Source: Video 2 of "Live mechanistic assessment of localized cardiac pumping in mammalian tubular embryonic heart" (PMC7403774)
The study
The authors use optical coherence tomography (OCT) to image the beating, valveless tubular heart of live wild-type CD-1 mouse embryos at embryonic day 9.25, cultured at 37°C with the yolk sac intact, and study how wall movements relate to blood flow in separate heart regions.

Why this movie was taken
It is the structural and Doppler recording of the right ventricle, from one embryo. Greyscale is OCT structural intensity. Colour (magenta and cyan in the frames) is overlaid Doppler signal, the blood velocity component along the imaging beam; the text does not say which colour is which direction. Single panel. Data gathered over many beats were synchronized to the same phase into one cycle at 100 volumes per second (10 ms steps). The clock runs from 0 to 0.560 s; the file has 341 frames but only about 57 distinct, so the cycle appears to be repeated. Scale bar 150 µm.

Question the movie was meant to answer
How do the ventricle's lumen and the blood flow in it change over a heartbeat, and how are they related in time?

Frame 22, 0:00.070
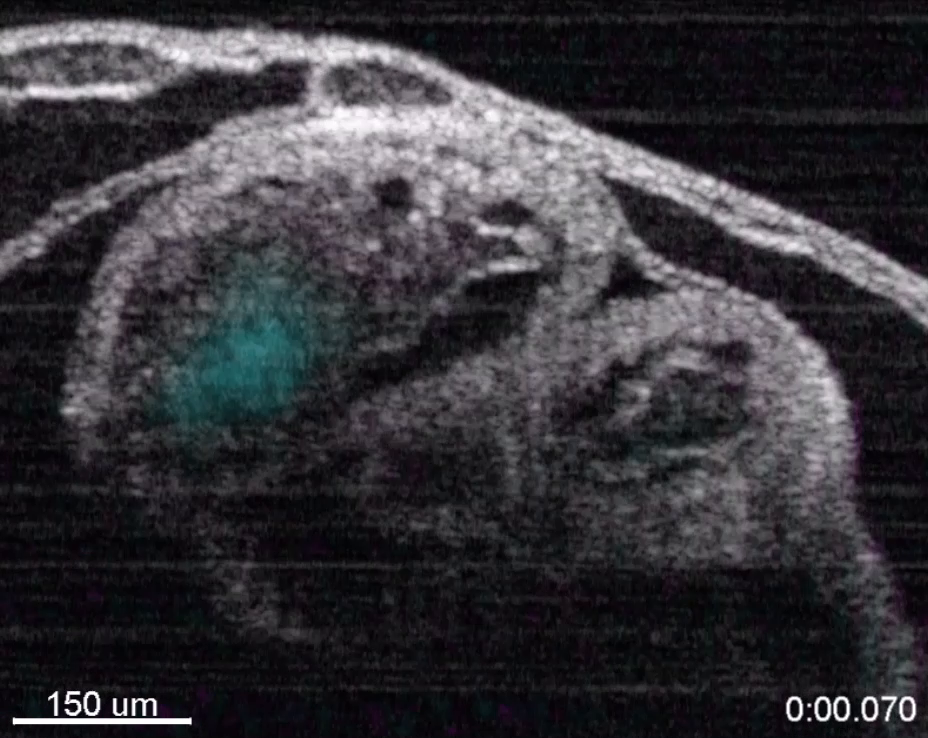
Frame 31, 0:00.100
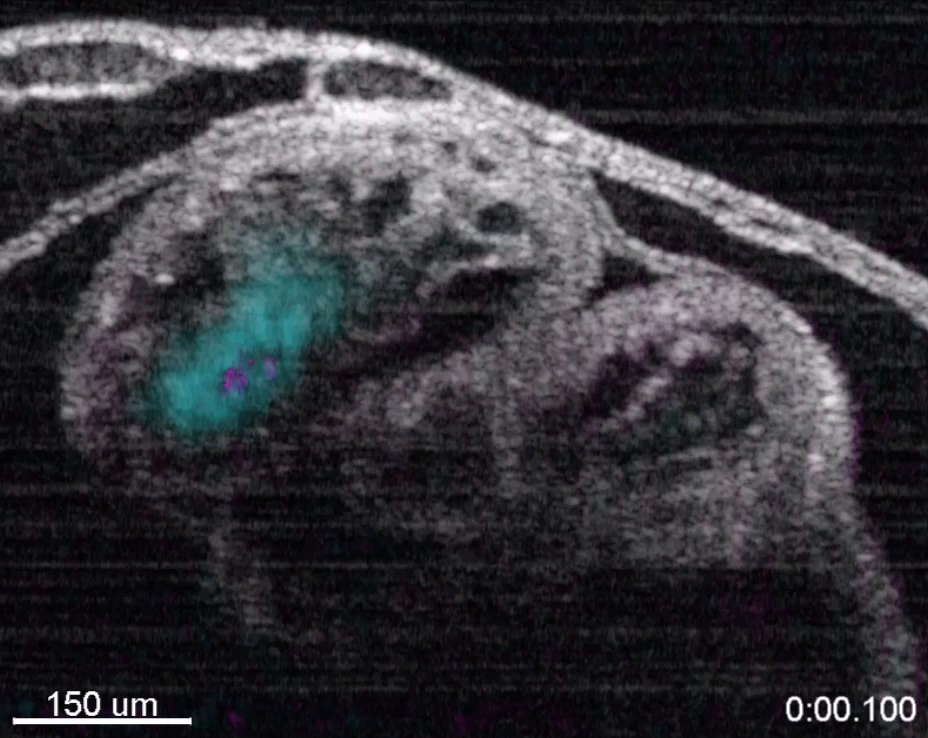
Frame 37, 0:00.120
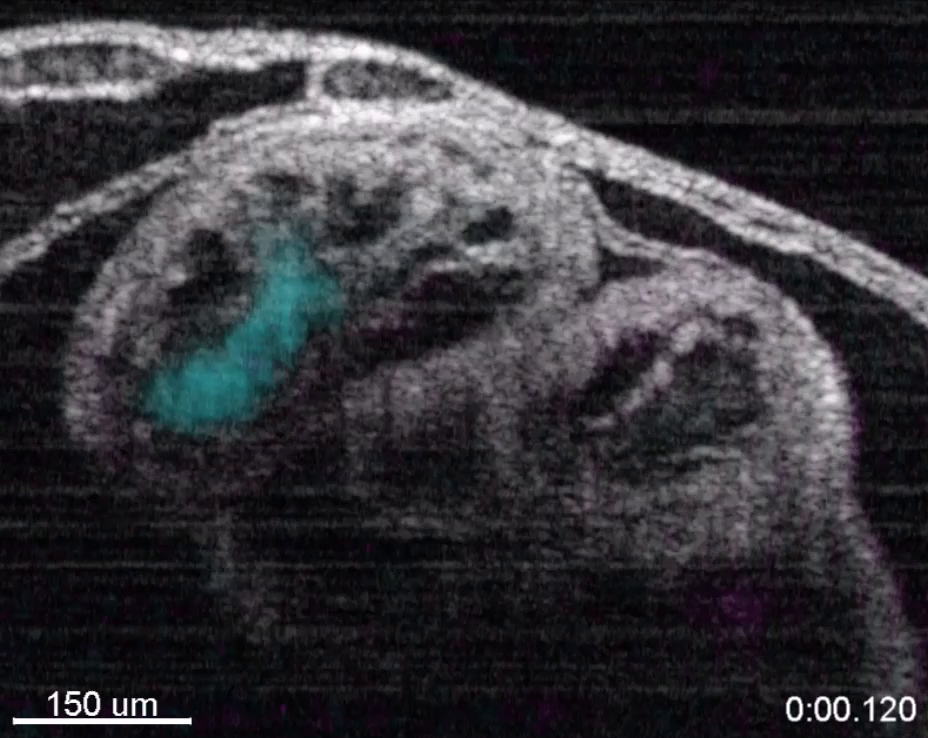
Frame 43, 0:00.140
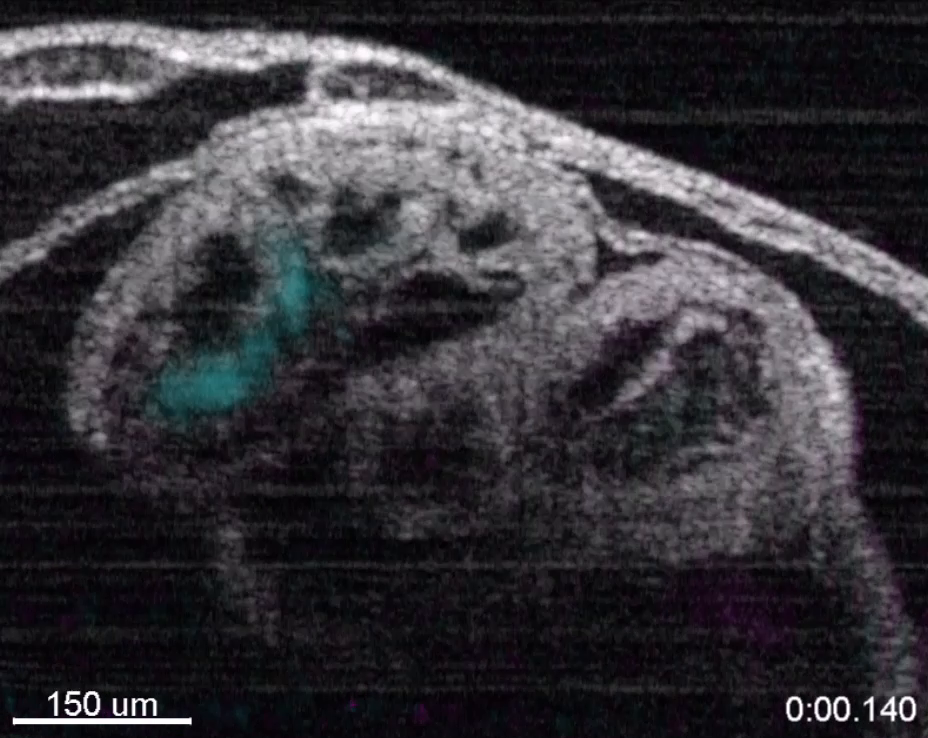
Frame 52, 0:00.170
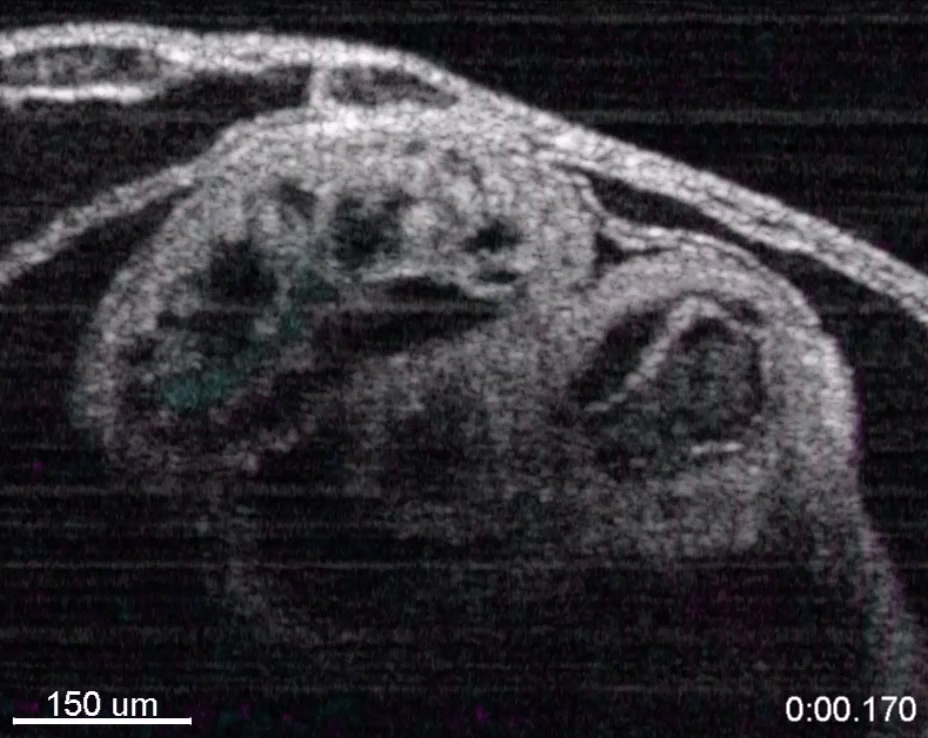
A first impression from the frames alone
The same channel carries both flow directions in one beat, so flow here is locally to and fro. Seen: the weak stream at 0.480 to 0.030 s and the strong jet at 0.050 to 0.170 s lie along nearly the same oblique path with opposite Doppler sign. Established: in a tube with steady forward transport, a fixed point should keep one sign unless the tube rotates or flow reverses. Inference: either one phase is locally retrograde, or the plane cuts a side recess or bend that fills and empties through one path. Because both jet speed and stream width differ, net transport could still be forward. The notes call the phases filling and ejection but do not raise this consequence.

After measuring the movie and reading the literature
Blood briefly runs backward before each forward surge
In one early mouse heart's right ventricle, blood moves weakly backward and then strongly forward along the same channel in each averaged beat, which the source paper already reports and plots.

What could not be tested comes first: this movie is one plane of one embryo, so flow at both ends of the ventricle, and tilt out of the plane, are beyond it. The right-ventricular reversal also did not clearly repeat in the only other movie showing that chamber (0 of 1).

At E9.25 the mouse heart has no valves, so blood can slosh back. The first reader saw one oblique channel carry both Doppler colours in a beat and inferred local to-and-fro flow. For this embryo that is right, and the paper states it.

In the pixels, the signed colour signal where the streams overlap falls to -14 at 0.56 s, crosses zero before 0.05 s, rises to +60 at 0.11 s and returns to baseline by 0.19 s; the baseline varies by 0.3. About 93-95% of the weak stream lies inside the strong one, and their long axes stay within 41-48 degrees, so rotation in the plane does not explain the sign. Structure in the channel is nearly still from 0.50 to 0.01 s, while neighbouring tissue moves the opposite way. At 0.02-0.04 s the tissue itself rises, so the fading end may be mixed. A later diffuse magenta patch, 0.21-0.29 s, follows upward tissue movement and is best read as wall motion.

The paper settles direction. Fig. 3 labels cyan forward and magenta retrograde on this plane. The text places reversal at the beginning of lumen opening. Fig. 5 plots about -3 nL/s backward and 37 nL/s forward; by my reading about a tenth of the forward volume returns. The cause is inferred by the authors: a wall-driven pressure gradient, with a Granger test significant at one of three lags. They call biological conclusions premature.

Other movies are mixed. The left ventricle shows a weak late reversal and the outflow tract none, matching Figs 8 and 11. In the whole-heart movie the right-ventricular channel is at or slightly on the forward-coloured side before its jet; Fig. 1 labels no retrograde flow there either. A different plane or beam angle may hide it, but the count does not support a general claim.

A review of earlier work describes strong retrograde flow with net forward transport in the E9.0 mouse heart, and zebrafish reversing flow was quantified in PMC2773122. The observation is real here and correctly interpreted, but not new.

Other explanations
Channel rotation flips the sign: in-plane axis changes only about 6 degrees and stays oblique; out-of-plane tilt untested; 0.03. Tissue motion: disfavoured for 0.50-0.01 s, may contribute at 0.02-0.04 s, and preferred for the diffuse 0.21-0.29 s patch; 0.02 for the main phase. Phase wrap of a forward jet: the magenta phase is weak and passes smoothly through zero; fits only the specks at 0.08-0.10 s; under 0.01. Side recess that fills and empties by one path: the authors place L1-L3 across the main lumen, and the roughly tenfold forward excess in Fig. 5 does not fit a recess that returns to the same volume each beat; 0.02.

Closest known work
PMC7403774 (source, opened): identical finding in this very movie; nothing is left as new. PMC7712379 (opened at search words): review citing earlier Doppler OCT of the E9.0 mouse heart with strong retrograde flows in atrium, atrioventricular and bulboventricular regions and net forward flow; same phenomenon, slightly younger; its ref. 71 was not opened. PMC2773122 (opened at search words): zebrafish reversing flow, strongest at the atrioventricular canal; other species and site. PMC9409458 (opened at search words): review of valveless pumping that reproduces the source analysis and discusses retrograde flow in zebrafish and quail.

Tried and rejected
Raw colour thresholds missed the weak magenta. A check returned a picture but no values, so it is not used. Phase correlation gave near-zero shifts even where walls visibly move, probably locked on stationary scan lines (inference), and was replaced by template matching with a passed shift control. In the other movies a median baseline is biased where one colour lasts much of the cycle (a check inflates two-sign pixels), so raw traces are used. The fraction of SD003 cyan-region pixels with both signs printed 0.000, because that region lies elsewhere than the two-sign patch. No velocity or volume was taken from movie colours, which saturate and may wrap.

